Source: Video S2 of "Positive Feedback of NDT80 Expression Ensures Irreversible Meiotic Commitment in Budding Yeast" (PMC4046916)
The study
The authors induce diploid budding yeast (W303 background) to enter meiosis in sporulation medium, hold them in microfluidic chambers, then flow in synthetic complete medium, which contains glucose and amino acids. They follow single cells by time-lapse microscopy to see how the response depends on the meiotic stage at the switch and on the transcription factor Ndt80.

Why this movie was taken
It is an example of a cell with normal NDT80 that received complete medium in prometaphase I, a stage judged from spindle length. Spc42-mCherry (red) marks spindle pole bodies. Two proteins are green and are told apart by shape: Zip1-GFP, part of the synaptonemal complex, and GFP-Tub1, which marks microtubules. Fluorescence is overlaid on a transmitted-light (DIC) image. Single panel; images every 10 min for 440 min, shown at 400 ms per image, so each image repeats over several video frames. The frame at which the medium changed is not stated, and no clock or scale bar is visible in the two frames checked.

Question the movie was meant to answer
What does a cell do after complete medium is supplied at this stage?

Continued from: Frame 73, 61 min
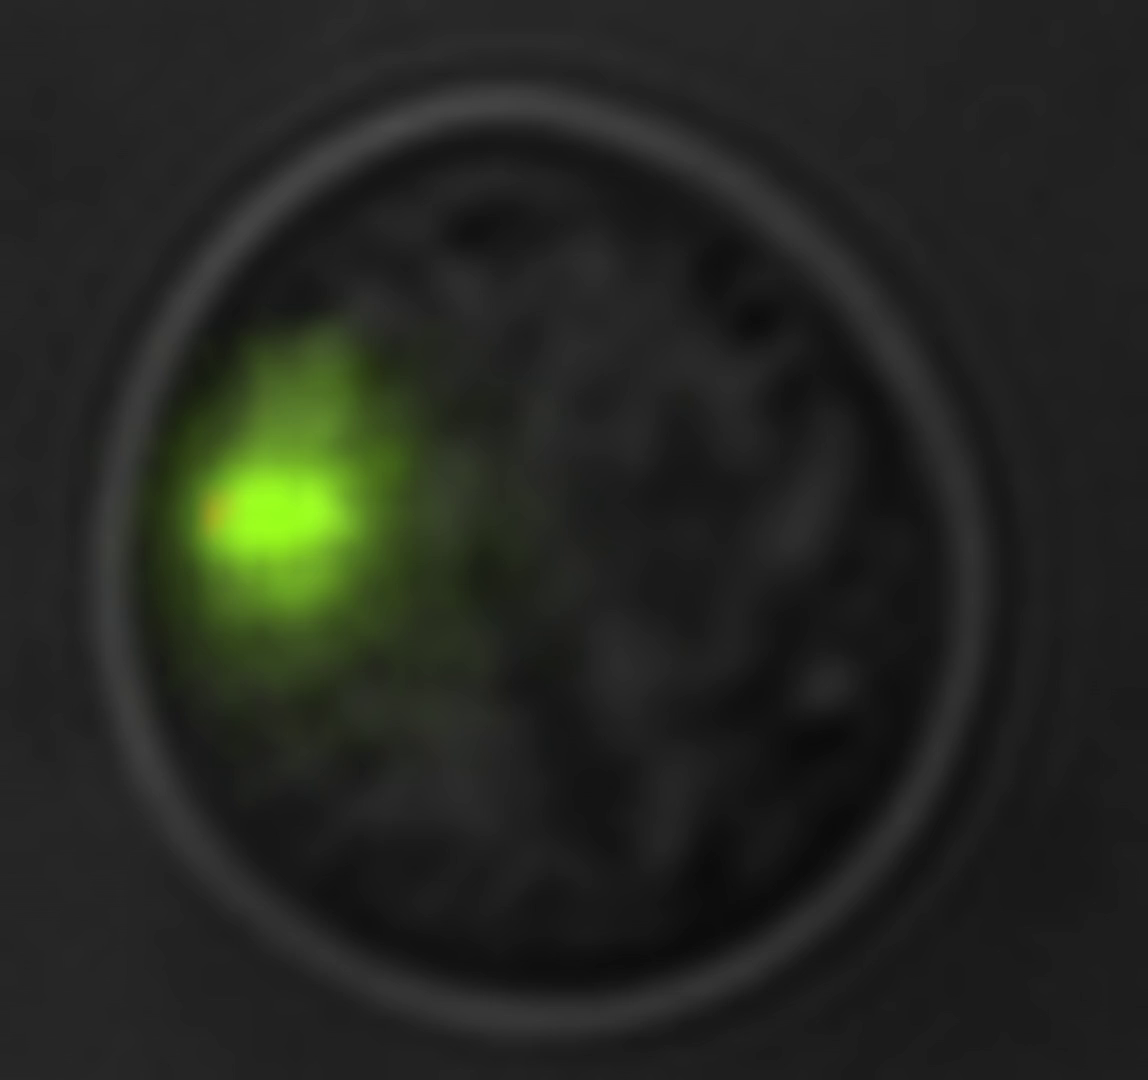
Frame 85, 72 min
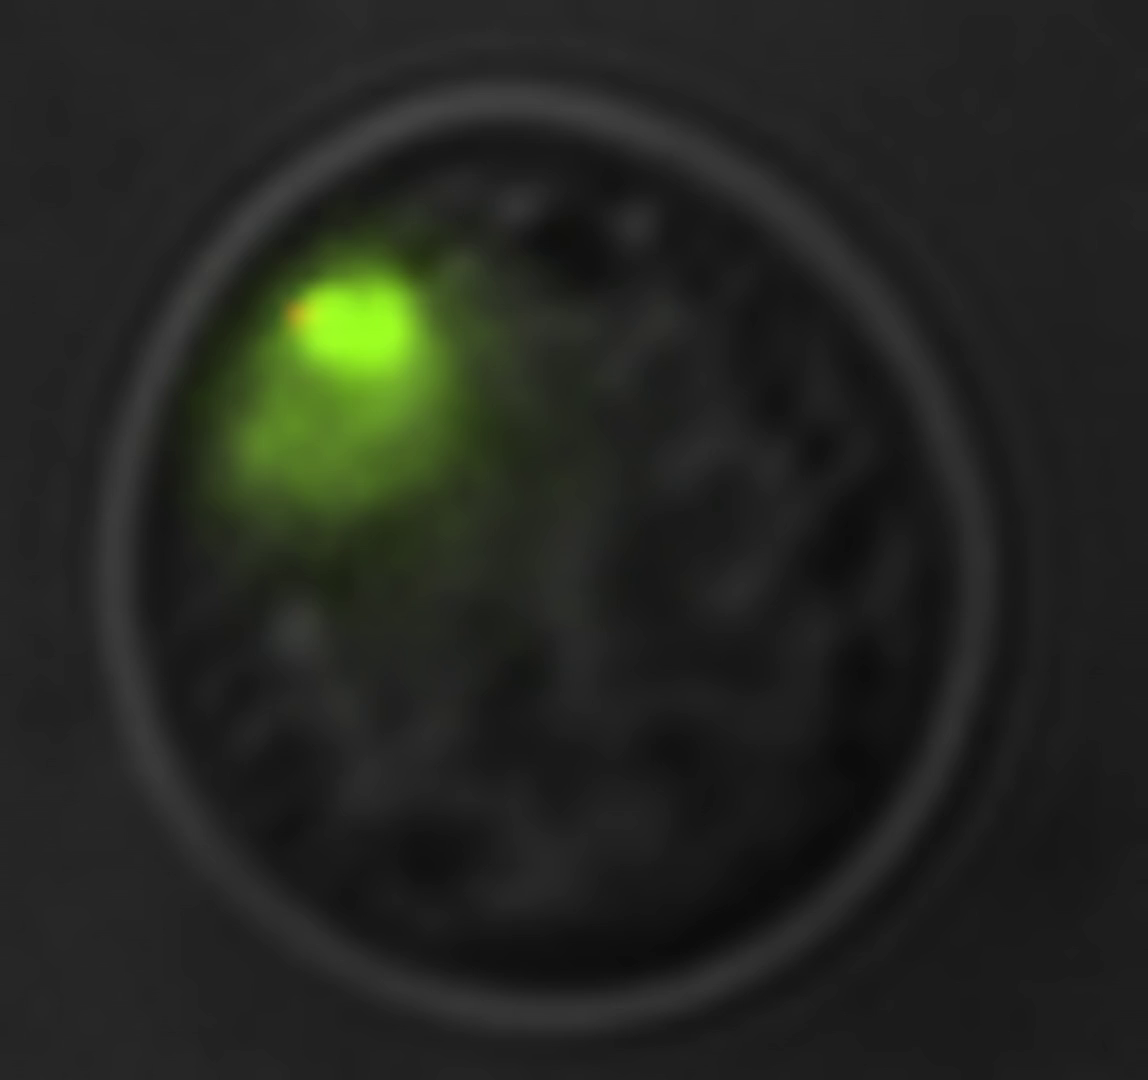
The cell still appears to be in late prophase I, and its nucleus is still on the move. The pole body and its bright array have travelled together along the cortex by about a quarter of the cell's diameter. The broad, probably Zip1-GFP signal has moved with them, but it now lies almost entirely on one side of the array as a rounder patch. The nucleus has therefore probably turned as well as shifted, placing the array at its margin. Actin-driven telomere movement remains a plausible cause.

The array is shorter and blunter, widening away from a single compact Spc42 focus. GFP-Tub1 microtubules splaying from unseparated pole bodies, or a bundle tilted out of the focal plane, would look like this. So would a Zip1 aggregate beside the pole, which this block-like shape keeps in play. There is no elongation and no visible second pole, so spindle assembly is not evident. Zip1 shows no clear loss, and the cell has no bud.

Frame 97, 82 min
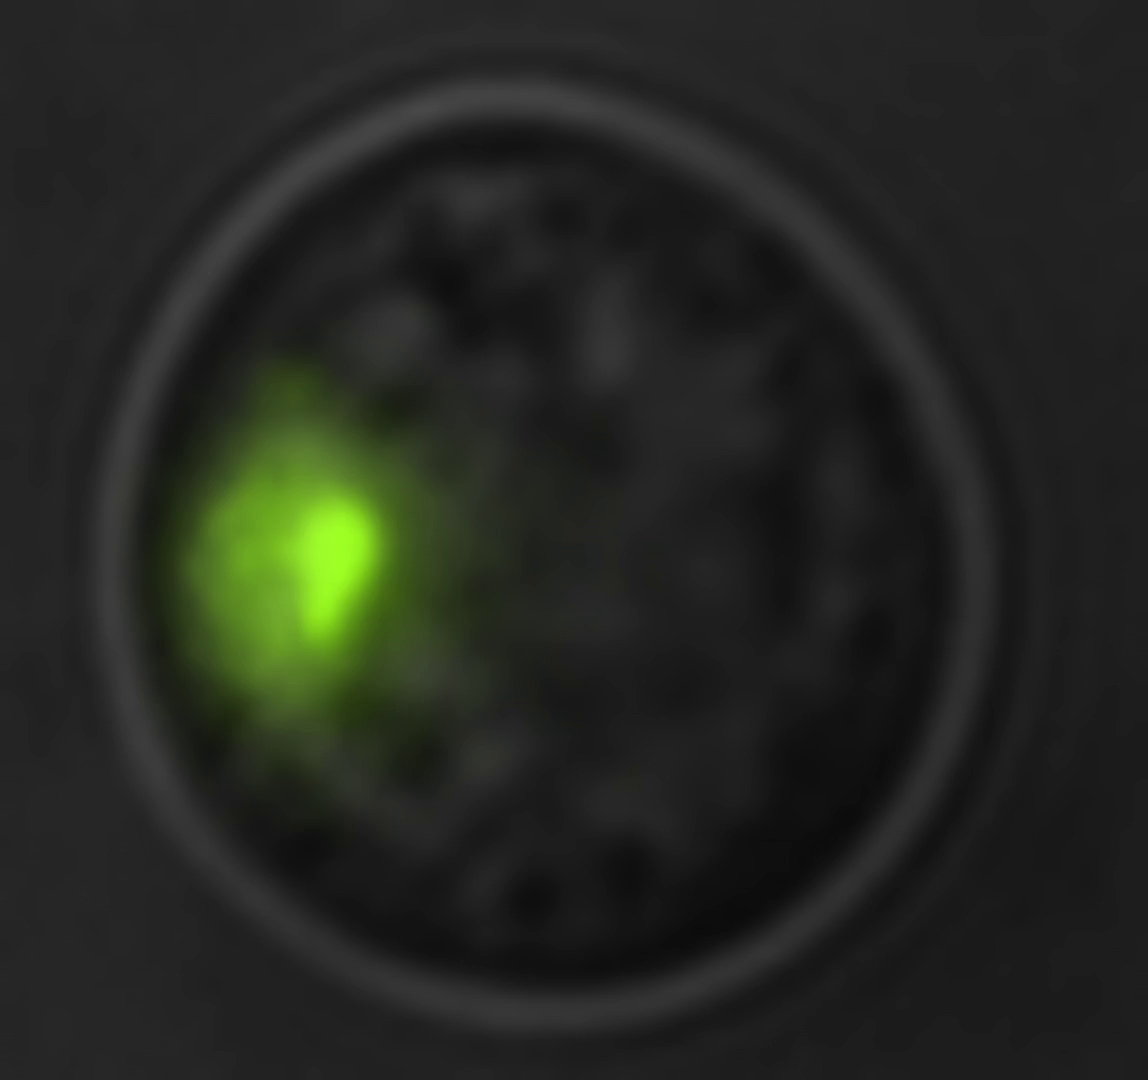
The cell still appears to be in late prophase I, and its nucleus has made another large move. The bright body and the broad, probably Zip1-GFP signal have together travelled about a quarter of the cell's diameter along the cortex, back the way they came. The nucleus has probably also turned, because the bright body now lies on its interior-facing side, with most of the fainter signal between it and the cortex. Such repeated reversals are unlike the steady positioning of a spindle, but they do not show what does the pulling. In other work, whole-nucleus movement in yeast prophase I is separate from, and rarer than, telomere-led motion (PMC8656277), so cytoplasmic microtubules pulling on the pole body remain as plausible here as telomeres.

The bright body is now a narrow teardrop, no longer a block, and Spc42 is not visible at either end. This resembles 51 min, when the pole body also vanished with the bright body facing inward. The pole may simply turn out of focus, but this keeps a Zip1 aggregate as a serious alternative to GFP-Tub1 microtubules. Spindle elongation is not evident, Zip1 persists, and no bud has formed.

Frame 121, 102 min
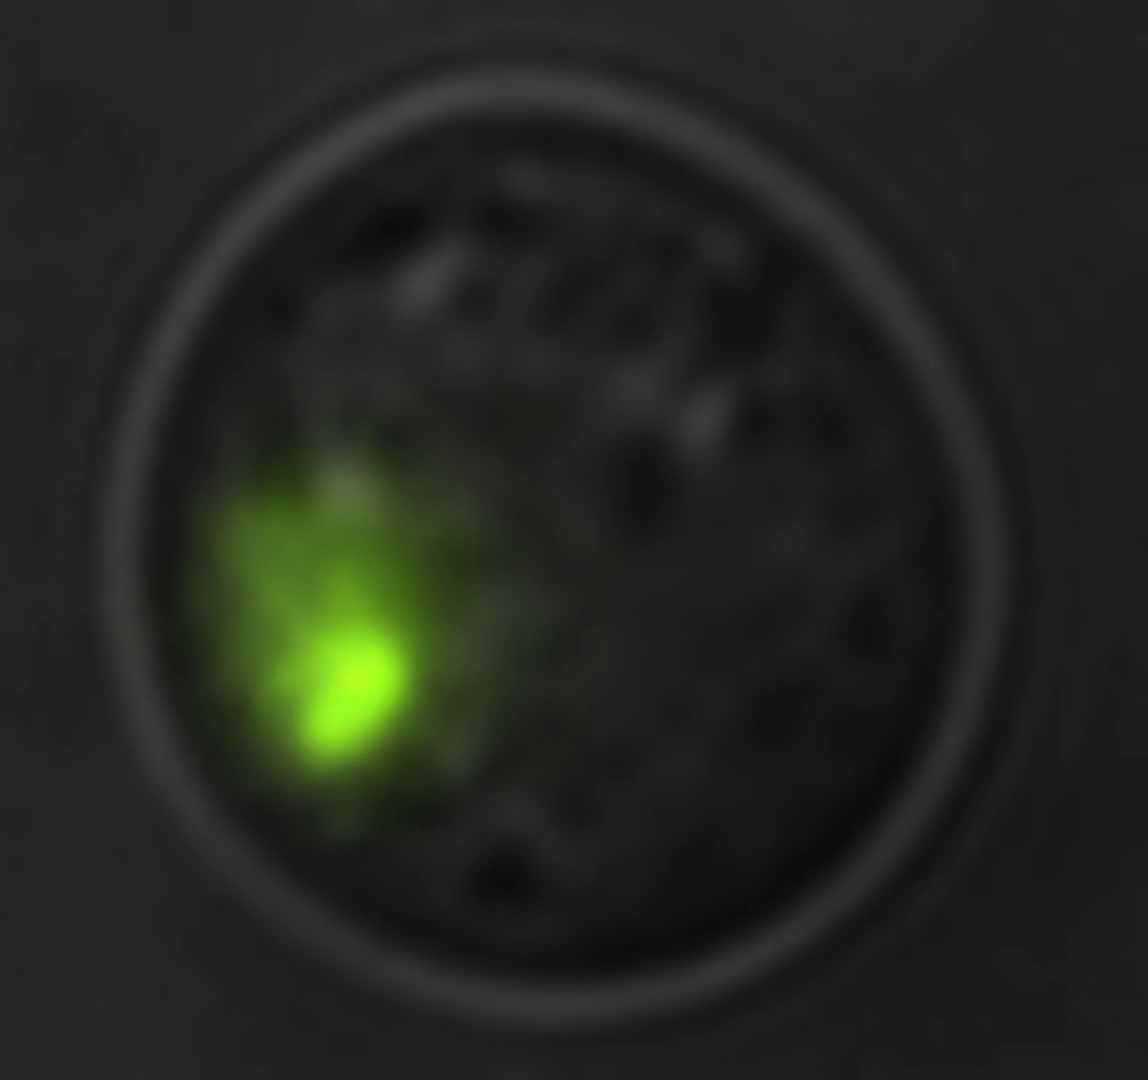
The cell still appears to be in late prophase I, with a one-sided array at an unseparated pole body and a nucleus that keeps reorienting. At 92 min a single Spc42 focus reappeared at the narrow tip of a bright wedge that broadened into the nucleus, as at 20 min. This favours GFP-Tub1 microtubules fanning from the pole and weakens the 82-min suggestion of a free Zip1 aggregate, though Zip1 could still add to the brightness.

By 102 min the bright body has become a compact oval at the opposite end of the fainter, probably Zip1-GFP signal. It has shifted further than that signal has, so the nucleus has probably turned more than it has travelled. Spc42 is now only a weak trace within the oval, not at its tip, perhaps because the array is tilted and the pole lies above or below focus.

A hidden second pole remains possible, but there is no spindle elongation. The nuclear signal looks somewhat dimmer, too little to call Zip1 loss, and no bud has formed.

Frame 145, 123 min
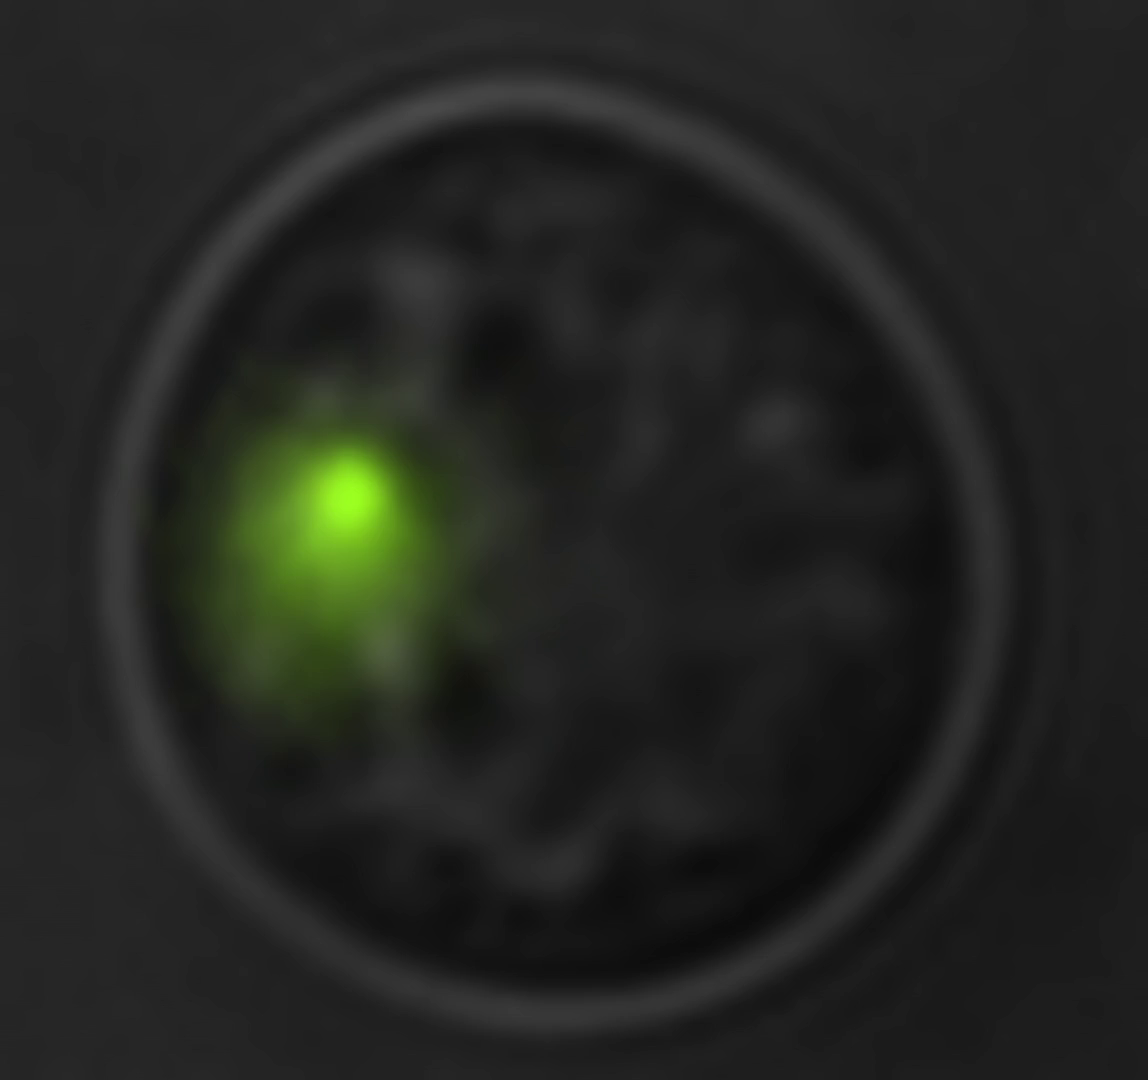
The cell still appears to be in late prophase I, and its nucleus has probably turned again while largely staying in place. The bright body has crossed from one end of the broad, probably Zip1-GFP signal to the other, about a fifth of the cell's diameter, whereas that signal has moved much less.

At 113 min the body was a narrow bar on the interior-facing side, with one faint Spc42 focus at its outer end. This again favours GFP-Tub1 microtubules at unseparated pole bodies. By 123 min it has become a small, round spot with a fainter skirt spreading into the nucleus, and no Spc42 is visible. The bundle may now be seen nearly end-on or may have shortened; a Zip1 aggregate would also look round.

A short spindle tilted end-on cannot be excluded, but elongation is not evident. The broad nuclear signal persists, so Zip1 loss is not clear, and no bud has formed.

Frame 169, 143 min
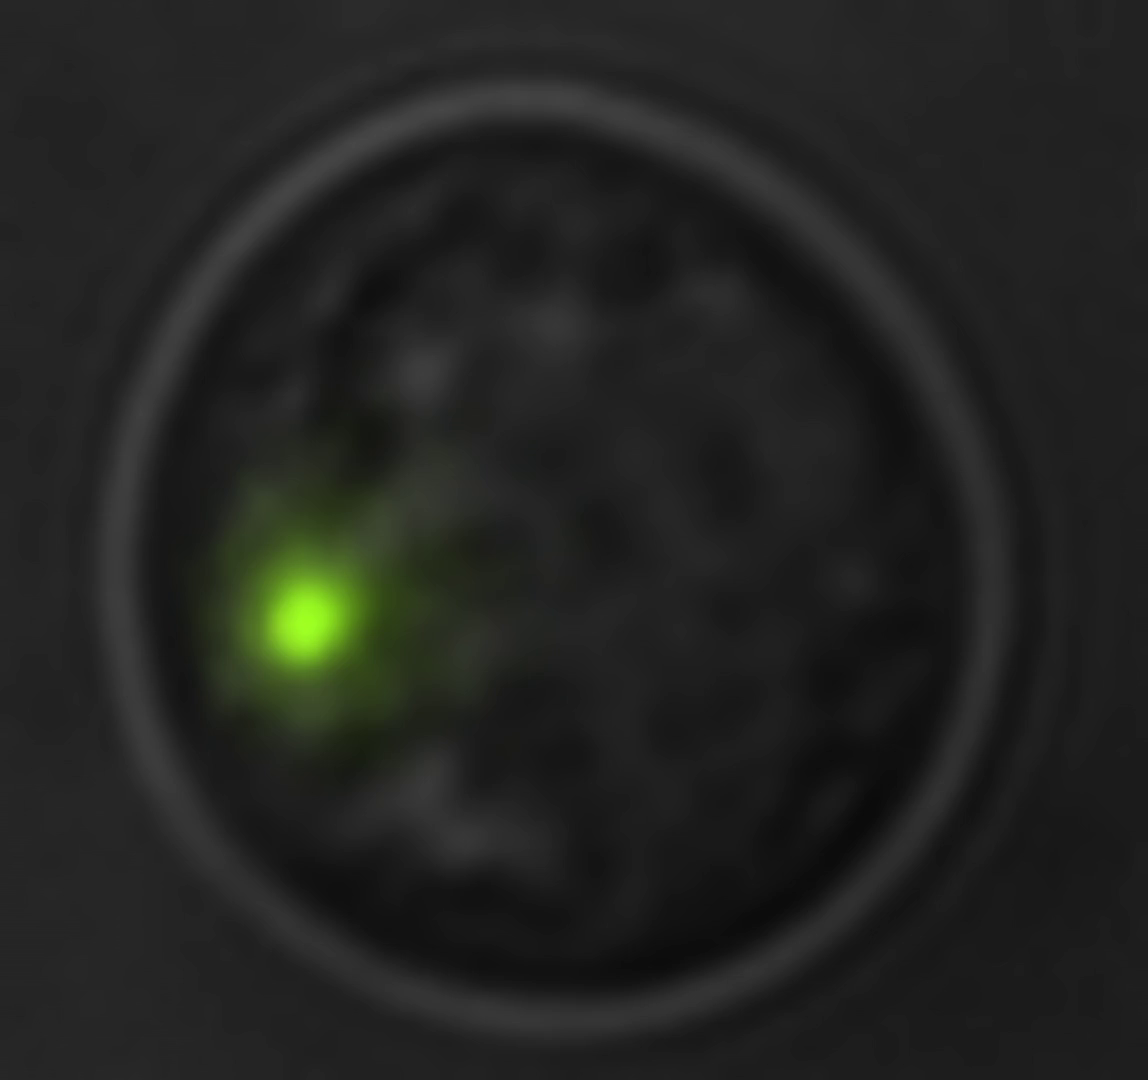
The cell may be starting to leave pachytene, because the broad, probably Zip1-GFP signal that had filled much of the nucleus has thinned. By 133 min it had become a dimmer halo around the bright body, and it stays weak at 143 min. Synaptonemal complex disassembly, which Ndt80 drives, would release Zip1 and look like this. Chromatin turning out of focus could also dim the signal, so Zip1 loss remains provisional.

The microtubule array is still one-sided. The bright body moved along the cortex by about a sixth of the cell's diameter in the first 10 min, then barely moved. At 133 min it was a short wedge pointing inward, with a faint Spc42 focus at its cortical end, again favouring GFP-Tub1 at unseparated pole bodies. It is now a compact, round spot without visible Spc42, perhaps the same array seen end-on; a Zip1 aggregate would look similar. A short spindle pointing along the line of view could hide here, but no elongation or bud is visible.

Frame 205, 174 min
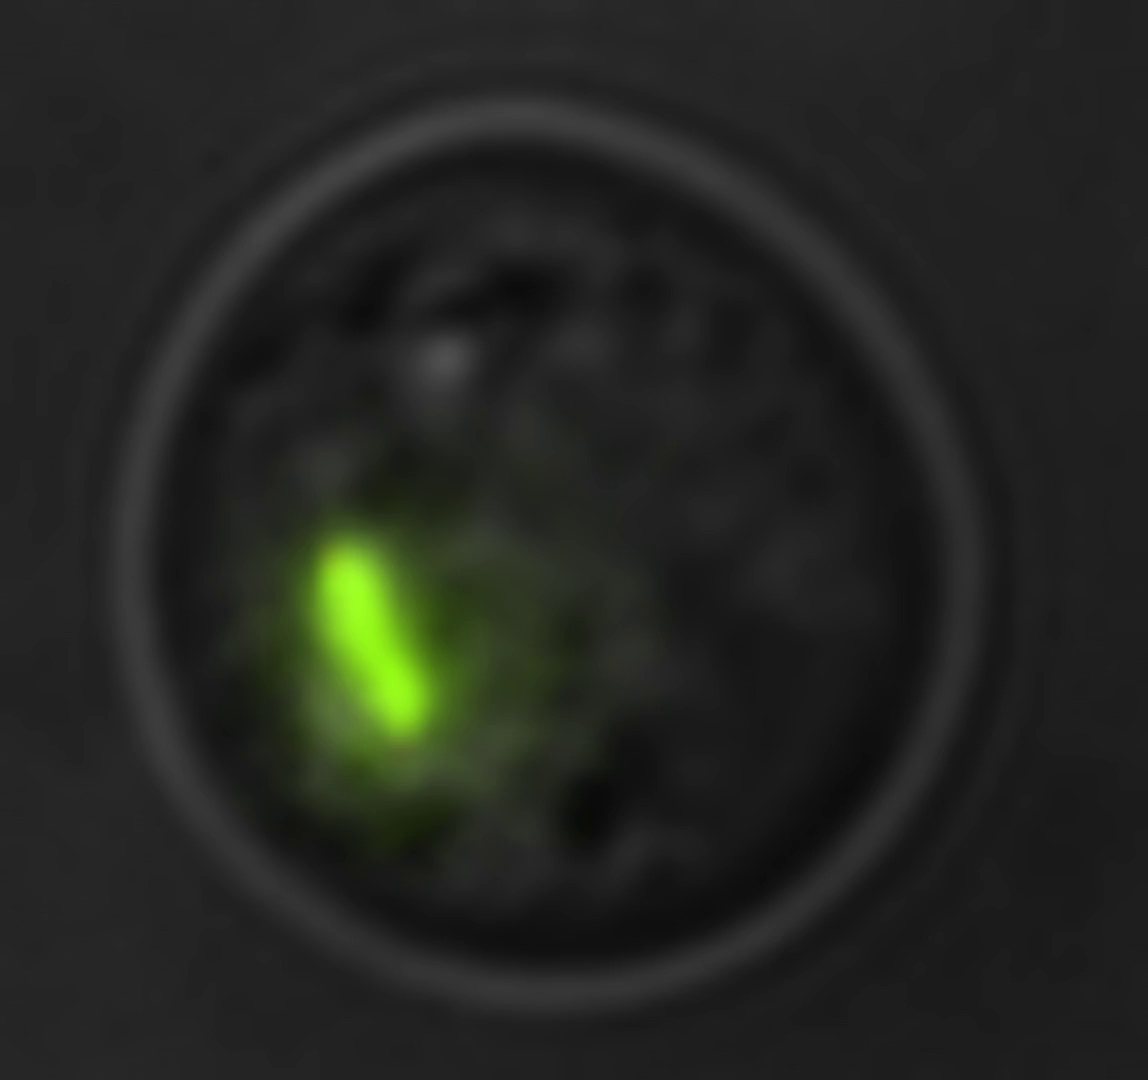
The cell has probably built its meiosis I spindle and entered prometaphase I. By 153 min the round spot had become a straight rod of nearly even width, unlike the earlier wedges, about a fifth of the cell's diameter long and nearly a quarter by 174 min. Faint Spc42 traces at both ends now suggest separated pole bodies joined by GFP-Tub1 microtubules. The spot at 143 min may already have been this spindle seen end-on, and some earlier bars, read as one-sided arrays, could also have been short spindles.

The spindle turns by roughly 60–70° between images with little elongation, so anaphase I has not begun. Cytoplasmic microtubules pulling on the poles could swing it. The weak, diffuse nuclear signal supports Zip1 release, expected once Ndt80 acts.

Between 164 and 174 min the cell, which had been swelling slowly, abruptly lost about 5% of its diameter in both width and height, with no change in how sharply its edge is focused. GFP brightened in the same image. Two other cells filmed in this study show a similar sudden 3–4% shrinkage with brighter GFP, at about the stage when each is said to have received complete medium. Complete medium has therefore probably just arrived, drawing water out if its osmolarity is higher, while this cell is in prometaphase I. No bud has formed.

